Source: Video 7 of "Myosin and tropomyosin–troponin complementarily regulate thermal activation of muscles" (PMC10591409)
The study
The authors use an infrared laser (1,455 nm) to heat isolated muscle myofibrils and purified muscle proteins locally under the microscope, and compare skeletal and cardiac versions of myosin and of the thin-filament regulatory proteins tropomyosin and troponin.

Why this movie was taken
It is one of the protein combinations tested in an in vitro motility assay. Thin filaments rebuilt from rabbit fast skeletal actin, tropomyosin and troponin lie on a coverslip coated with porcine β-cardiac myosin, in relaxing solution (pCa 9, essentially no calcium) with ATP and methylcellulose. The white lines are the filaments, labelled with rhodamine-phalloidin; rhodamine fluorescence itself dims when warmed. Single fluorescence panel, 30 frames per second, clock in seconds at top left. Starting temperature 23°C. The laser is focused at a spot marked by a yellow circle, at the high heating level; heating periods for this myosin were 10 s. The temperature rise is 17, 16 and 14°C at 10, 30 and 50 µm from the spot. Scale bar 10 µm.

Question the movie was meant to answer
How do these filaments behave before, during and after local heating without calcium, and does it vary with distance from the heat source?

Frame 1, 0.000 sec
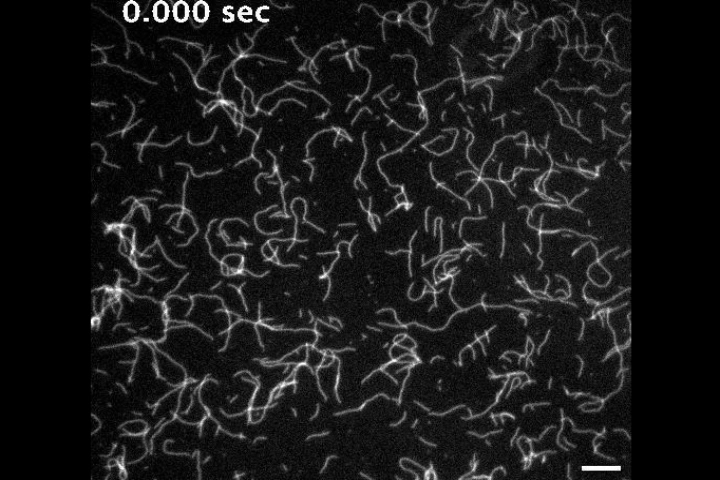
Each thread is a rebuilt thin filament: rabbit skeletal actin, carrying tropomyosin and troponin along its length, lying on a bed of porcine β-cardiac myosin. With ATP present, these motors can cycle, binding actin, stroking and letting go, and so slide a filament along the glass. Regulation decides whether they get the chance. At pCa 9 troponin has almost no calcium on its regulatory sites, so troponin I should hold tropomyosin over the myosin-binding sites and keep the filament switched off. The experiment asks whether warmth alone can loosen that block. A 14–17°C rise from 23°C takes the filaments to roughly 37–40°C, around body temperature or slightly above, and should also speed β-cardiac myosin's slow ATPase cycle.

The system is now at its starting temperature, with no heating mark showing. Filaments from a few micrometres to more than 20 µm long are sharply resolved close to the surface, probably held there by methylcellulose, which limits sideways diffusion, along with weak myosin contacts. Many bend, loop, cross or gather into star-like clusters, perhaps because methylcellulose crowding bundles them. Their being near the myosin does not mean they are activated: one frame cannot show whether they slide, so the off state remains an expectation.

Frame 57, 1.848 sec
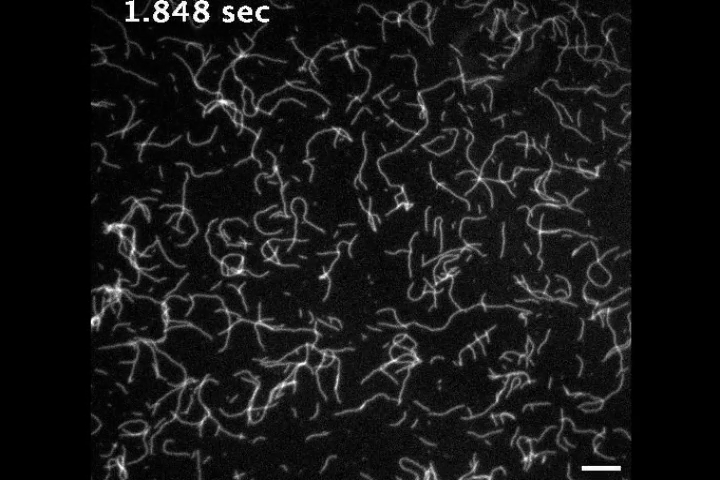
The thin filaments stay switched off at 23°C. Over 1.85 s, with no heating mark yet, the long filaments, loops and star-like clusters keep their positions and shapes, and short filaments drift by no more than about 0.1 µm in a second. Cardiac myosin is slow, but in a similar assay it moved calcium-activated filaments at about 1.2 µm/s at 24°C (PMC7179743), so active filaments should have slid about 2 µm by now. This supports the expected block: with almost no calcium on troponin, tropomyosin probably keeps most myosin heads from binding strongly and stroking in sequence, although ATP is available.

The filaments also barely wriggle, so something holds them close to the surface, probably methylcellulose plus brief or weak myosin contacts. Stillness alone cannot exclude inactive motors or filaments stuck to damaged, ATP-insensitive heads. Sliding on warming that stops on cooling would argue against both. This interval is the unheated baseline.

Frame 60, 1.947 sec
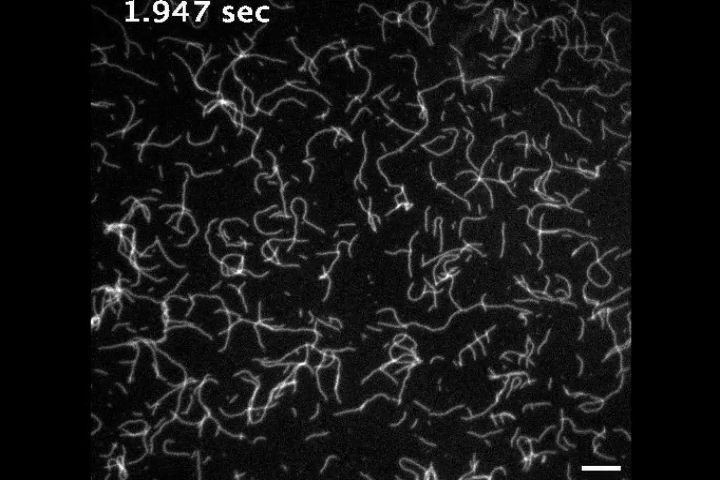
The thin filaments show no visible change over this tenth of a second: long filaments, loops and clusters keep their positions and shapes. There is also no clear rhodamine dimming and no heating mark, so the filaments are probably still at 23°C.

This interval adds little to the evidence for the off state. Even an activated filament sliding at about 1.2 µm/s would advance only some 0.1 µm, too little to judge reliably here, so the case for calcium-free troponin–tropomyosin blocking β-cardiac myosin still rests on the longer baseline. It does show that thermal bending and sideways drift are small on this timescale, even for the free ends of filaments, consistent with methylcellulose and surface contacts holding them down.

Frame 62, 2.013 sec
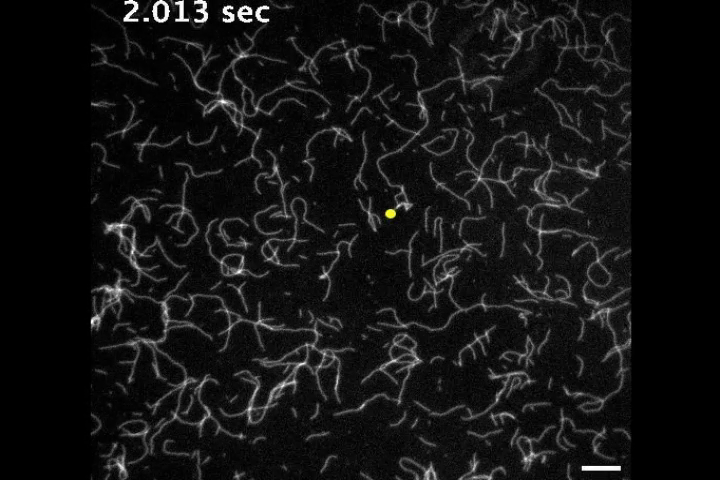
The thin filaments have just begun to warm, and none visibly slides yet. The heating mark appears at 1.980 s and the rhodamine dims in that same frame. By 2.013 s it has lost about a quarter of its brightness within 10 µm of the spot but only about a tenth beyond 60 µm. The filaments keep their lengths and shapes, so this is the dye's response to heat rather than actin loss. Water absorbs the 1,455 nm light directly, so filaments at the spot probably warm within tens of milliseconds. The uneven dimming suggests that distant filaments lag while heat spreads, so the shallow gradient of 17°C at 10 µm and 14°C at 50 µm is probably not yet reached.

The lack of movement does not yet show that the calcium-free block survives heating. With calcium, cardiac myosin drove filaments at about 9 µm/s at 40°C in a similar assay (PMC7179743), so full activation could have moved the nearest ones a few tenths of a micrometre by now. Incomplete warming, the block itself, or slow binding of the first heads could each explain the stillness.

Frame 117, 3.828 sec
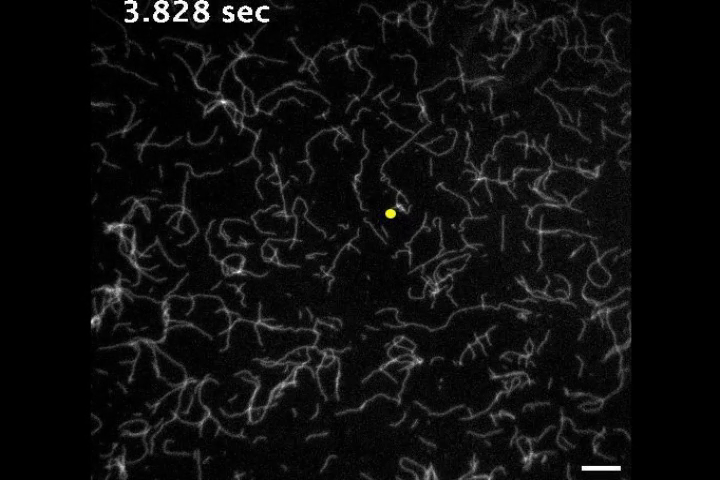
Heat is partly lifting the off state without added calcium: β-cardiac myosin is now driving thin filaments near the spot. Shifts become clear there about 0.7 s after heating starts, then at 20–30 µm by 0.9 s and at 30–40 µm by 1.2 s. By 3.8 s the free filaments nearest the spot slide at about 2–6 µm/s and have advanced a few micrometres. Others have kinked into wavy shapes, as expected if motors push one stretch against a part still held back. Neighbours move in different directions, which argues against convection.

Warmth probably weakens troponin I's hold on actin or loosens tropomyosin itself, uncovering sites, while faster myosin cycling turns binding into sliding. In other assays cardiac thin filaments began sliding without calcium above roughly 35°C (PMC7179743). Activation is graded: some filaments 20–30 µm out shift or ripple, but most about 40 µm or more away barely move. Since these should end up only about 3°C cooler, the response may be steep near 37–40°C, perhaps through cooperativity along tropomyosin. Slower warming farther out may add to the delay, because rhodamine has kept dimming since 2.013 s, faster than its bleaching before heating.

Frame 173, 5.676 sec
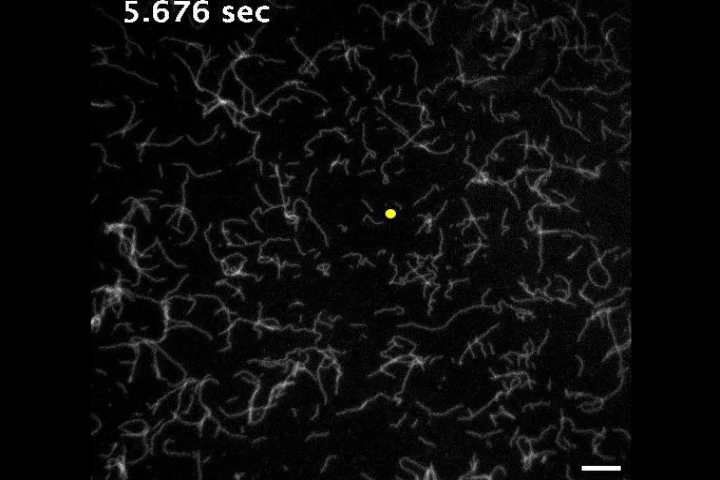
Heat keeps the thin filaments near the spot switched on, and β-cardiac myosin now pulls many of them apart. Within about 25 µm, filaments glide several micrometres in different directions, typically at 2–4 µm/s and up to about 6 µm/s beside the spot. Wavy filaments there break into short pieces that keep moving, and the tangle about 20 µm away spreads into shorter strands. Severing probably occurs where active heads tug against a stretch held by inactive or damaged heads, or by a crossing filament. Some thinning at the centre may be rhodamine dimming or fragments lost from the surface.

At about 30 µm, loops open and a long filament slips along its path at nearly 3 µm/s, while large clusters about 45–50 µm away remain almost in place. Bundling or tethering may restrain those clusters, but most isolated short filaments beyond 50 µm barely move either, so snagging is not the whole reason. The graded response persists, so it is not just a brief delay in heating. Strongly bound heads may help hold tropomyosin open, but only cooling can show whether activation is reversible or regulation has been damaged.

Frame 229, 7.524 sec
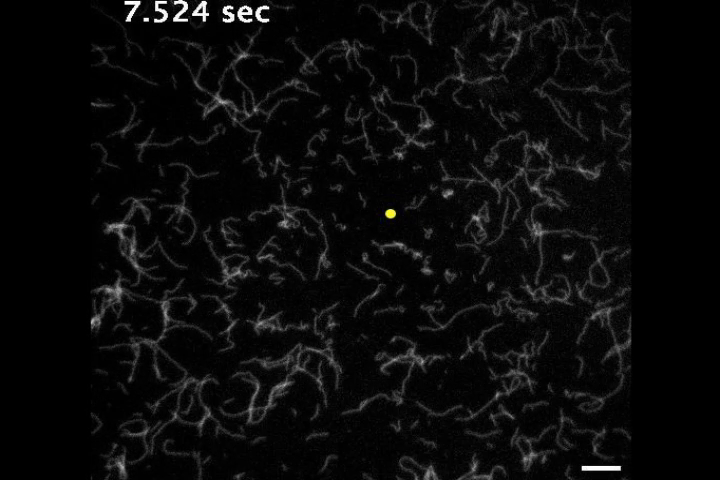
The thin filaments stay switched on after about 5.5 s of heating, and β-cardiac myosin keeps sliding and breaking them. The tangle about 20 µm from the spot comes apart as strands move off in different directions. Several pieces crumple into compact knots, probably because motors keep driving the rear of a filament whose front has stalled. The hub about 25 µm away also unravels, its filaments drawn out into straighter strands.

The rear end of the long filament roughly 30 µm out advances about 5–6 µm at a steady pace, close to 3 µm/s. Short filaments that slide do so at a similar 2.5–2.7 µm/s from the spot out to 40 µm, but about three quarters slide within 20 µm, under half at 20–40 µm and fewer than one in ten beyond. In this interval, then, distance mainly limits how many filaments are driven rather than how fast. Slow recruitment is visible too, as a loop about 40 µm away collapses and nearby strands fray. Beyond roughly 50 µm, stars, loops and most isolated short filaments remain nearly still, which fits a steep thermal response or cooperative activation better than tethering alone.

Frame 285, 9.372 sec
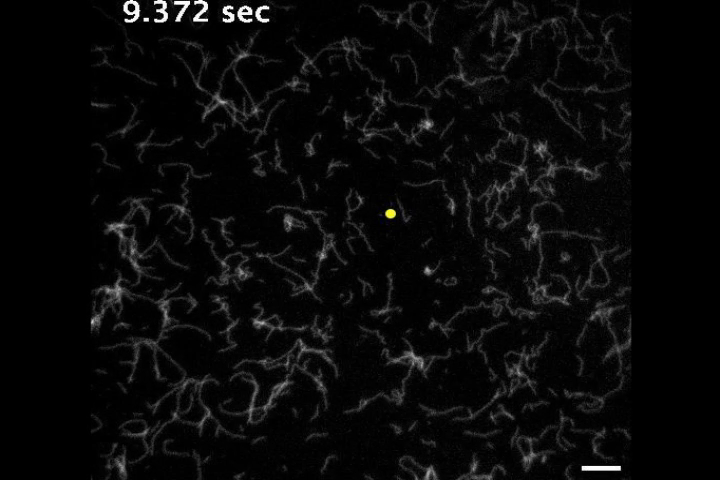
The thin filaments stay switched on more than 7 s into heating, and β-cardiac myosin now drives those near the spot faster than before, so prolonged warmth has not visibly disabled the motors. Sliding filaments reach about 8 µm/s within 10 µm of the spot, about 5 µm/s at 10–20 µm, and 2–3.5 µm/s at 20–40 µm, so speed as well as recruitment now falls with distance. Further slow warming, fuller activation, or shorter and less entangled filaments could each explain the gain. Neighbours still head toward and away from the spot, as expected if surface motors pull each filament according to its own polarity. Filaments passing close to the spot remain visible, so dimming alone is unlikely to explain the sparse centre; gliding has probably helped clear and redistribute them.

Crumpling is not always final: one bright knot draws out into a strand, probably as heads release the stalled part, while another filament curls into a ring beside the spot. The looped tangle 20–25 µm away opens, and a hub about 35–40 µm out tightens. Beyond about 50 µm most filaments barely change, so recruitment remains graded. Reversibility still awaits cooling.

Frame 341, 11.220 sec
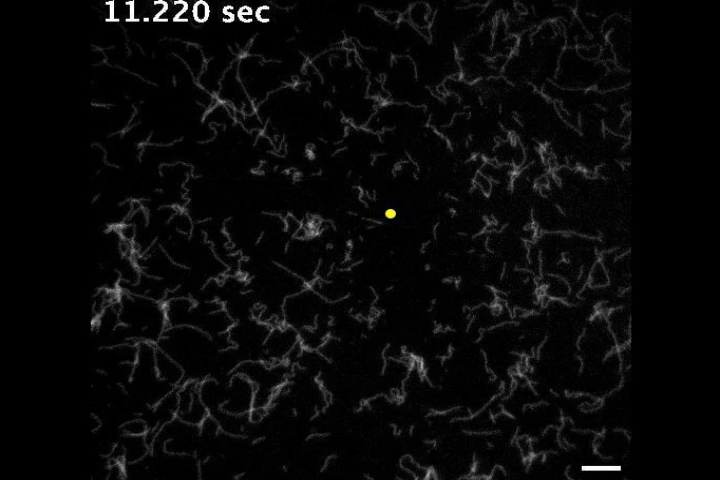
Β-Cardiac myosin keeps driving the thin filaments without calcium more than 9 s into heating, so the drive seems limited neither by failing motors nor by ATP. A filament passing near the spot slides very roughly 5 µm/s, then curls into a ring. Short sliding filaments average about 4–5 µm/s out to 30 µm, with some near 9 µm/s, against about 3 µm/s at 30–40 µm.

Filaments crumple and release repeatedly. A filament about 25 µm from the spot folds into a tangle and then loosens, while a compact knot nearer the spot breaks into small pieces. Other strands gather into a bright mesh about 20 µm to one side, so motors redistribute filaments as well as shorten them. The area around the spot becomes sparser, probably through gliding and severing, with some dimming or detachment.

At about 40 µm an arched bundle now comes apart and the hub 35–40 µm out contracts further, showing slow recruitment. A few filaments at 50–60 µm begin to creep or straighten, but most stars and short filaments out there still hardly move.

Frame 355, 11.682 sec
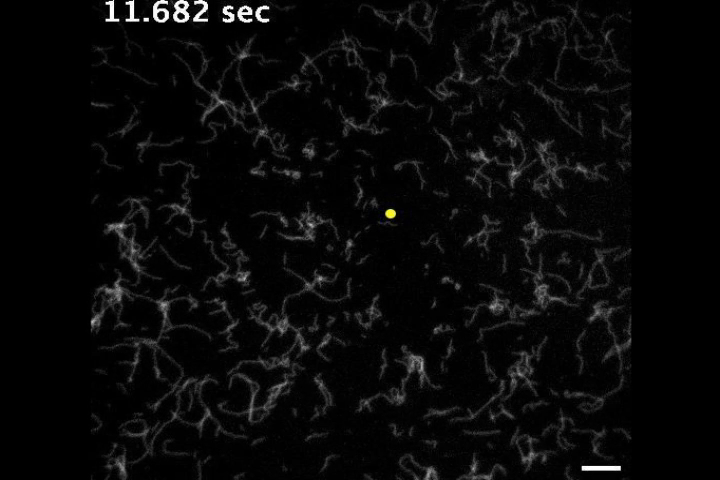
Β-Cardiac myosin is still driving the calcium-free thin filaments 9.7 s into heating. A short filament slides past the spot by about 4 µm in 0.46 s, close to 8 µm/s, and others 16–28 µm away glide along their own axes at nearly 7 µm/s. Top speed thus changes little over the 1–2°C or so across this region once a filament runs freely. It approaches the roughly 9 µm/s at which cardiac myosin drove calcium-activated filaments at 40°C in another assay (PMC7179743), so heat alone may bring the best-driven filaments near full activation. Slower neighbours are often bent or snagged.

Motors also keep pulling snagged filaments loose. The bright mesh to one side of the spot splays into separate strands, the filament curled near the spot draws out again, and a crumpled one beside it straightens. Such release suggests transient tethers rather than permanent attachment.

Beyond about 50 µm most filaments stay nearly still. The heating mark remains, so reversibility is still untested.

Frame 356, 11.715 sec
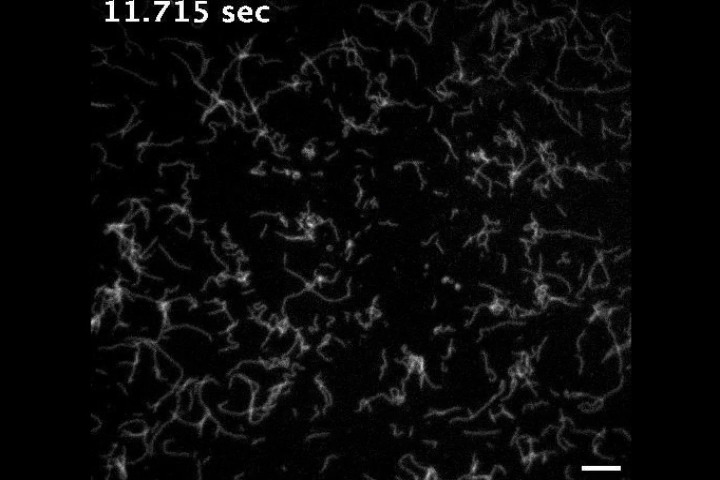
The thin filaments have just begun to cool: the heating mark is gone, about 9.7 s after it appeared. Within this single 33 ms frame, rhodamine already brightens on filaments near the spot and, more weakly, farther out. The filaments' lengths and shapes are unchanged, so this is the dye recovering as heat spreads into the surrounding water. Recovery this fast means that part of the earlier dimming was thermal, not bleaching or lost actin. The area around the spot stays sparse as the dye recovers, which supports real clearing of filaments by gliding, severing or detachment.

Whether troponin–tropomyosin has blocked β-cardiac myosin again cannot be read yet. Even at 7–8 µm/s, a filament would advance only about 0.25 µm in this time, close to the limit of detection, so the lack of a clear shift does not mean it has stopped. The next frames should test reversibility.

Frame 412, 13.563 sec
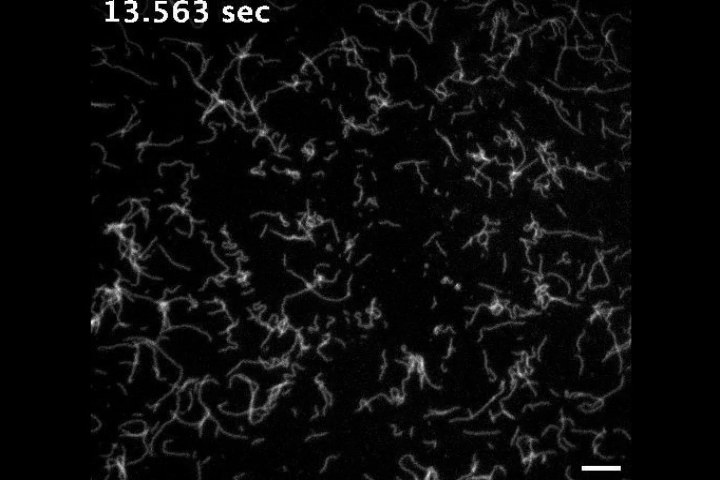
Cooling switches the thin filaments off again, and quickly. Near the spot, where filaments had been sliding at up to 7–8 µm/s, even free short pieces stop within about 0.1 s of the heating mark disappearing and then hold their places apart from small wriggles. Rhodamine has by then regained only part of its final recovery, so sliding probably ends before the filaments are back at 23°C. Cooler motors alone would not explain this: at about 1.2 µm/s, their calcium-activated speed near 24°C in another assay (PMC7179743), they should still move an active filament about 2 µm in this interval. Tropomyosin has therefore probably covered the binding sites again. Any strongly bound heads helping to hold it open were evidently not enough to keep the filaments on once cooled.

Sliding that starts with warming and stops with cooling argues against permanent loss of regulation, and against inactive motors as the cause of the baseline stillness. The structural changes mostly remain: fragments do not rejoin and most knots persist, probably because methylcellulose and weak myosin contacts hold them, although a few short bent pieces relax and straighten. Rhodamine brightens further, as expected from cooling dye.

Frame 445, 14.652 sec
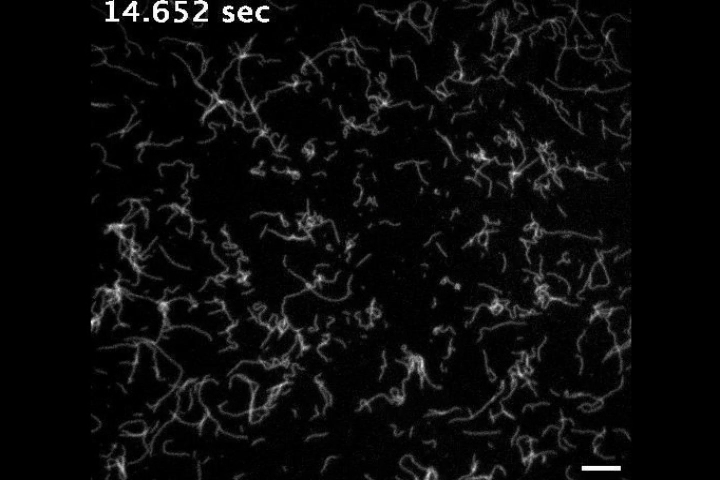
The thin filaments stay switched off about 3 s after heating ended. Throughout the view, long filaments, clusters and even the short free fragments near the spot keep their positions, and none slides along its length. Residual β-cardiac myosin drive at about 1.2 µm/s would have added about 1.3 µm in this interval, and more than 3 µm since sliding stopped, so calcium-free troponin–tropomyosin has probably restored its block. Behaviour no longer depends clearly on distance from the spot, as expected once heat has dissipated.

A few small crumpled pieces near the spot do wriggle, and one or two knots seem to open slightly without travelling. This looks like thermal bending and elastic relaxation after the motors stopped pushing. The larger rearrangements persist, since blocking the motors cannot rejoin broken filaments or return displaced ones. The region within 10 µm of the spot keeps less than a third of its original filament length. Whether these filaments would respond to a second heating is not tested here.

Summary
Calcium-free troponin normally keeps tropomyosin over actin's myosin-binding sites, so motors supplied with ATP cannot drive the filament. Consistent with this, the thin filaments stayed still at 23°C from 0 to about 1.95 s. Heating began at 1.98 s and dimmed the rhodamine at once near the spot, more slowly farther out. Filaments near the spot clearly shifted about 0.7 s later, and by 3.8 s β-cardiac myosin slid them at 2–6 µm/s in different directions. From 5.7 to 11.7 s the motors slid, buckled, broke and re-gathered filaments, and the fastest free ones reached 7–8 µm/s within about 30 µm. Filaments at 30–40 µm joined later or less completely, and most beyond 50 µm stayed put. Heating ended by 11.715 s and rhodamine began to brighten at once. Sliding stopped within about 0.1 s, and filaments held their places through 14.65 s, although broken and most crumpled ones did not recover. Heat therefore probably loosened the troponin–tropomyosin block reversibly, while faster myosin cycling turned the released binding into sliding.

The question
Without calcium, the filaments are still before heating, slide during it and stop soon after it ends. The movie answers this part clearly: compare 0.000 with 2.013 s (still), 3.828–11.682 s (sliding) and 13.563–14.652 s (still again). It also shows that the response falls with distance: strong within about 25 µm, partial at 30–40 µm, and slight beyond 50 µm, as seen at 7.524 and 11.682 s. Why it falls is answered only partly. Temperature drops just 3°C between 10 and 50 µm once settled. Tethered clusters are not the whole reason, since most isolated short filaments beyond 50 µm barely moved either. In the study's companion movie on skeletal myosin, with the same filaments and heating, filaments slid well beyond 50 µm, so the motor also shapes the reach. Sliding shows function, not tropomyosin position, and this movie alone cannot weigh regulatory release against faster motors.

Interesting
1. Recruitment looks steep: a few degrees separate sliding from near stillness. Yet in companion movies the same thin filaments slid on skeletal myosin even with a 10–12°C rise. The threshold seen here may therefore depend on how readily β-cardiac heads bind and help hold tropomyosin open, not on the thin filament alone. Moderately sure of the pattern, less of the cause. Test: step the temperature evenly from 30 to 40°C with each myosin at matched densities, scoring single filaments, with bare actin as a control.

2. Switching off (about 0.1 s) is faster than switching on (about 0.7 s near the spot). Re-blocking may be quick, whereas activation may need several β-cardiac heads to bind first, or heating may simply take longer to settle. Confident of the difference, unsure of the cause. Test: track single filaments frame by frame through heating and cooling, with a calibrated temperature trace and varied myosin density.

3. Motors broke filaments and left the warm centre with less than a third of its filament length within 10 µm, even after rhodamine recovered. Unevenly activated stretches or inactive heads may oppose active ones, and fragments may glide away or detach. Confident of the breakage, unsure of the cause. Test: remove inactive heads with extra actin and ATP, and compare with unregulated actin.

